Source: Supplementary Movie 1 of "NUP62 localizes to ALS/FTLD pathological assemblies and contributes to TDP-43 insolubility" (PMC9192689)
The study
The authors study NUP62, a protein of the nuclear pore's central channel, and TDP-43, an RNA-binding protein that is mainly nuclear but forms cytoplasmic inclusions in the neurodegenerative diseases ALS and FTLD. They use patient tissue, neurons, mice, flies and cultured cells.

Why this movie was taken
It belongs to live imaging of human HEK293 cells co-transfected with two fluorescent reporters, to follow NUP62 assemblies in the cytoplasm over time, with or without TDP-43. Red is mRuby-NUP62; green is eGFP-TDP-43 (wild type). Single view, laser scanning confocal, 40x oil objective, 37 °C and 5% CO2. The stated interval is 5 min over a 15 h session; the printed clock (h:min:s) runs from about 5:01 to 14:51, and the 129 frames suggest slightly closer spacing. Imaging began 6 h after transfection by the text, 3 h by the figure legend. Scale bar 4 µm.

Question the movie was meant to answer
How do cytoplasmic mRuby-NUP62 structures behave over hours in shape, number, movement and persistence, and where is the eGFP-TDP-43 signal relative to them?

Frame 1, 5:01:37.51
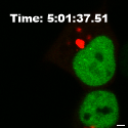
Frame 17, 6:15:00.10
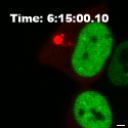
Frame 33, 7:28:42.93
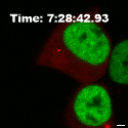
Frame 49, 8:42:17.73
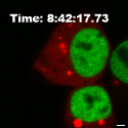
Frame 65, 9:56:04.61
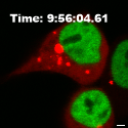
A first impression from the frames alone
Curved, strand-like NUP62 structures appear where a compact focus, and later the dense lobed body, are seen. Seen: a faint streak is present by frames 26 to 30. Bright curved or hook-shaped segments follow in frames 37, 44 and 48, clearly unlike the round droplets of the other two cells. A compact focus lies in this region in frames 52 to 66, a streak beside the nucleus in frame 77, and the dense lobed body from about frame 81. The notes record only foci here. Inference: NUP62 may coat a membrane (ER sheet, annulate lamellae, endosome) or form a fibrous or wetting assembly that later compacts, which could explain why this body does not round. The main alternative is a ruffle or thin margin of the dim cell, because similar fainter wisps border the upper cell. Continuity between strand and body is not established.

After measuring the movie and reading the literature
A briefly seen bent strand of NUP62
In one cell that was just starting to make the labelled pore protein NUP62, specks were followed by one thin bent strand, or a tight row of beads, lasting about 25 minutes; what it is made on, and whether it becomes the later lumpy body, was not shown.

What is missing comes first. The movie has no organelle marker, no depth and no second cell caught at the same stage, so neither the nature of the strand nor its fate can be decided.

What is seen: two bright cells already hold NUP62 droplets at the start. The right-hand neighbour is nearly black in red and brightens slowly (cytosol 2 to 17 over frames 20-68). Faint dots appear in frames 20-25, then one thin bent strand in every frame from 26 to 31, about 25 minutes. Its chevron is kept between frames (correlation 0.81-0.91). It is about 4-5 µm long in its clearest frames and as narrow as the narrowest puncta. It needs at least four beads in a fit, whereas the dot in frame 25 needs one. So it is not a round droplet, but a bead row and a continuous strand look alike at this resolution. The later 'strands' (37-48) are mostly brighter hooked chains and bead clusters.

The count is one strand in one of three cells, and none in the only comparable other movie, which starts too late. An automatic shape filter does not make it unique: it also flags 54 of 287 objects in the upper cell. Enlarged, the 22 in cytosol are bead pairs, bead rows and cell edges, none a lasting strand. These bead rows favour the bead-row reading.

The first reader's main alternative, a ruffle, is unlikely. Genuine ruffles at the upper cell stay dimmer than that cell's cytoplasm, while the strand is 9-15 times brighter than its own, although only about as bright as the upper cell's cytoplasm. No TDP-43 enrichment is detectable. No nuclear rim is measurable in this cell, which weakens annulate lamellae without excluding them. Lysosomes or debris remain possible. Assembly signal rises with expression in frames 23-48 (0.82), but not in 49-68 (0.07).

Compaction of the strand into the lobed body is not supported: nothing is in focus in 69-73, and a blurred second object already lies beside the nucleus in 44-60.

The source paper describes round reversible droplets and angular irreversible bodies; Fig. 5 and Supplementary Fig. 5 show no strand. The nearest opened work shows Nup62-containing annulate lamellae moving and fusing along the ER. A strand at the onset of NUP62 expression was not found, in a limited search. It merits repeating with ER and lysosome markers from the first hour of expression, and claims nothing beyond one object.

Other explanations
1. Continuous coated element: a tubule, annulate lamella or ER sheet (about 22%). For: smooth chevron; Nup62-containing annulate lamellae move along ER, fuse and split (PMC13180977). Against annulate lamellae: no nuclear rim peak. Median red across the dim nucleus edge rises monotonically from 1.2 inside to 5.1-6.1 outside (30 frames). In the upper cell the same measure has a slight maximum of 52.4 at 3 px outside, falling to 43.4, probably cell thickness. A rim weaker than the blur is not excluded, nor is an untagged rim.
2. mRuby in lysosomes/endosomes, or ingested debris (about 20%). For: red only, mobile, near the nucleus. Against: grows with the cell's own signal in 23-48. No marker excludes it.
3. NUP62 fibre (about 4%). Thickness unresolved; bead fits suffice.
4. Plasma-membrane ruffle or thin margin (about 3%). Tested: real ruffles at the upper cell edge in frames 44, 48, 55, 61 peak at 18-53 against that cell's cytosol of 62-82, never above it. The strand is 9-15 times its own cytosol, lasts six frames, and is separated by a dark gap from both bright neighbours. Against my rejection: its absolute brightness is only about equal to the upper cell's cytosol (45-53), so a detached piece of that cell is not strictly excluded.
5. Scan or noise artefact (about 1%): contradicted by six-frame persistence.

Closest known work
Nearest: PMC13180977 (opened in passages). Cytoplasmic nucleoporin foci containing Nup62 are annulate lamellae in HeLa, moving along ER with fusion and fission. Same: mobile, merging Nup62-containing cytoplasmic structures. Differs: not tagged-NUP62 overexpression; no membrane identity here. Left as new: one early, TDP-43-negative, non-round tagged-NUP62 structure at low expression.
PMC9192689 (source, opened): same reporter and cells; no strand described.
PMC4671610 (opened in passages): annulate lamellae pore complexes in mammalian cells.
PMC10308366 (opened in passages): C. elegans FG-nucleoporin condensates including Nup62; foci.
PMC9733332 (opened in passages): Nup62 co-aggregates with TDP-43; no strand in passages read.
PMC11076500 (not opened; abstract only): Nup98 peptide fibril in vitro.

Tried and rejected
Round droplet: rejected for frames 27-30 by bead fits, with frame 25 passing as one dot. Ruffle: tested on real ruffles. TDP-43-driven shape: no green enrichment in frames 25-48. Uniqueness of thin or irregular shape by automatic filter: failed, since 54 of 287 upper-cell objects are also flagged; on viewing, the 22 in cytosol are bead pairs, bead rows and cell edges. Growth with expression: holds in 23-48, not 49-68. Nuclear rim: none in the dim cell. Strand-to-body continuity: not found. The first automatic puncta fit gave absurd widths and was replaced by the filtered fit in a check.

